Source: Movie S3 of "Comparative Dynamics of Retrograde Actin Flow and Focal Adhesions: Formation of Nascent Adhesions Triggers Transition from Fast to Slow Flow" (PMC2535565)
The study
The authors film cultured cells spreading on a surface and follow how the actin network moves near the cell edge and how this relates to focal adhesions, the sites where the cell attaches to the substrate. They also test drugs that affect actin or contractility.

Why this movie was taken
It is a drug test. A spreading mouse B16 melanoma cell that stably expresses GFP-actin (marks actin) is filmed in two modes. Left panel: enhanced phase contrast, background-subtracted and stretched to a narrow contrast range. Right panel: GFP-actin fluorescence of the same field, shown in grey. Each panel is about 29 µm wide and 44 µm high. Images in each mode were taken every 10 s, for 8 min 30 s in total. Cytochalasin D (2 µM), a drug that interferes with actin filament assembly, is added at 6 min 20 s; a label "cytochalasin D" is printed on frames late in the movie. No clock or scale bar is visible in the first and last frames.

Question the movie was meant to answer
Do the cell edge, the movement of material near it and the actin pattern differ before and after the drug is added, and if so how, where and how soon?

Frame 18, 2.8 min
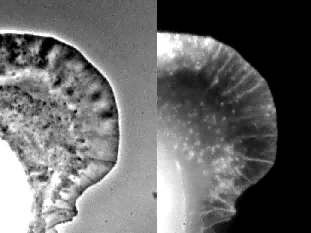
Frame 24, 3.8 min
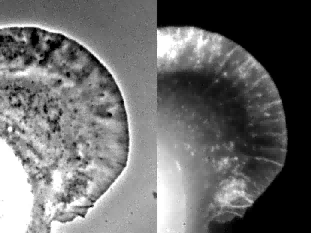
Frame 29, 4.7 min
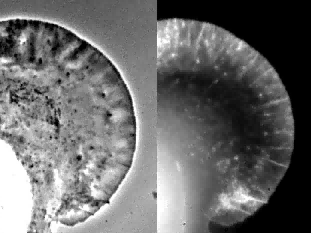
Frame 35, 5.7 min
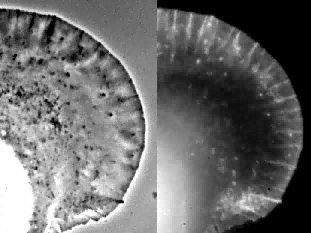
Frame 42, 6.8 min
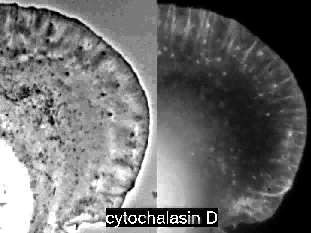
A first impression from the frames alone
Transient phase-dense patches near the edge may leave compact, lasting actin spots. Seen: a dense patch near the flank edge at about 3.0-3.5 min loses its inward tail and leaves a compact phase-dark spot that is retained as the edge moves on. A second dense patch touches the lower flank edge at 6.0 min and clears it by 6.3 min, and a persistent GFP-actin spot lies close by through the drug period. The repeated order suggests a pathway: local thickening or dense network at the edge, then condensation to a fixed spot. Inference: the patch could be network piling up where a new attachment first resists flow, or a small ruffle that touches down and adheres. The second pairing is positional only.

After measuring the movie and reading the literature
One fixed actin spot precedes its dark patch
In one spreading melanoma cell, the clearest small fixed actin dot (one of four strong ones) was already there before the dark patch around it grew, so that patch did not create it, although for two other dots dark material was present first or the order could not be decided.

The first reader saw dense patches near the flank edge and lasting compact spots, and suggested that patches turn into spots. The structures are real. The proposed order fails for both pairs named, but my opposite order is clear in only one of the four strong fixed spots.

The limits come first. There is one cell and no adhesion marker, so whether any dot is an adhesion cannot be tested here. Dark material near candidate spots is no more common than at edge-matched control points. Spot B appears after a dark band, and dark material touches the place of spot C about 20 s before its dot, although there the moving edge confuses the order. The fourth strong spot was not assessed.

In the first named pair, a GFP-actin dot is present at frame 15, 0.9 µm behind the edge. The dark area around it then doubles by frames 18-19 and is mostly gone by frame 23. A dark edge rim was already there in frames 13-14, so it is the growth of the patch, not all darkness, that follows the dot. The dot holds its place for six minutes while the edge moves on.

In the second pair, the bright spot C is 70 s older than the patch and about 2.3 µm to the side. The patch leaves only a weak, fading actin focus, but its decay overlaps the drug. B is separated from its band by pale network, so it is no simple condensation. Ten of 17 patch tracks touch no strong spot. Debris is unlikely.

The authors report the spot-first order for paxillin adhesions, with dense material accumulating and flow slowing just behind. My own check of their movies supports it in one of three events: in S7 dark pixels rise after paxillin appears, while in S6 dark material was there beforehand and the fluorescence is refreshed too rarely. Earlier counts that seemed to confirm S6 were partly an overlay effect. Flow behind spot A slows about 30 s before the rows below it in phase contrast, but the GFP estimate disagrees later and the window includes the patch. So restraint of flow remains an inference.

The reading I favour, for spot A only and at about even odds, is the ordinary one: a small attachment holds the network and material piles up on it. A ruffle landing on it, or chance, remains possible. All five figures were opened; Fig. 1C, from this movie, shows only flow kymographs. The nearest prior results are the source itself and the fixed actin dots in PMC3863413. What is left as new is a single B16 example, and a lead that two of three spots outlast the drug, unlike the small adhesions in Fig. 4A.

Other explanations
1) Patch condenses into a spot (the reader's pathway). FOR: B follows a dark band; dark material touches C at f27 before its GFP dot at f29; D rises with patch 2. AGAINST: A precedes growth of its patch; C is older than patch 2 and off to the side; B is separated from its band by pale network; 10 of 17 patch tracks touch no strong spot. About 0.12 as a general pathway; not excluded for C or D.
2) A small ruffle folds back and lands around an existing spot. FOR: very dark patch with bright flanks; ruffling at a new adhesion in S7. Not separable from network pile-up without height data. About 0.3, overlapping the best explanation.
3) Chance overlap of patches and spots. FOR: median darkness 0.23 at spots and at controls. About 0.3 for A; the likely account of pair 2.
4) Debris on the glass. AGAINST: bare substrate at A, B and C before arrival is unremarkable (minima -4.1 to -6.2; 5-15% of null lower) while a known speck gives about -12.7. About 0.05.
5) Display or focus artefact. AGAINST: both channels agree, and A's order is set four minutes before the drug. Below 0.05.

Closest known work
PMC2535565 (source, opened), nearest: adhesion first, dense material second, with paxillin in REF-52. Differs: S3 shows GFP-actin in B16 with no adhesion marker, and its spots are not mentioned.
PMC3863413 (opened, passages): stationary actin-rich puncta just behind the lamellipodial tip at early adhesions with Myosin 1E, FHOD1, Arp3 and beta3-integrin. Differs: those are transient, A lasts over 6 min; no dense-patch sequence in the passages read.
PMC3206032 (opened, passages): ventral actin waves, also in B16-F10, followed by integrin; those travel and are not phase-dense.
Left as new: one B16 example seen through actin, and the persistence of two spots in the drug.

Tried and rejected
Automatic onset backtracking: contaminated by the passing edge. Spot census: near the misaligned-channel null except the top four. Spot-patch association: no excess, but diluted by false candidates. S6/S7 dark counts of a check: partly overlay-refresh artefact; redone with never-red pixels, only S7 holds. Local flow behind A: mixed. Debris: rejected with a positive control. S2: spots exist from the start in the frames viewed. S8: no phase channel. S10: viewed, not measured. Cannot be run: adhesion marker, TIRF or IRM in this cell.

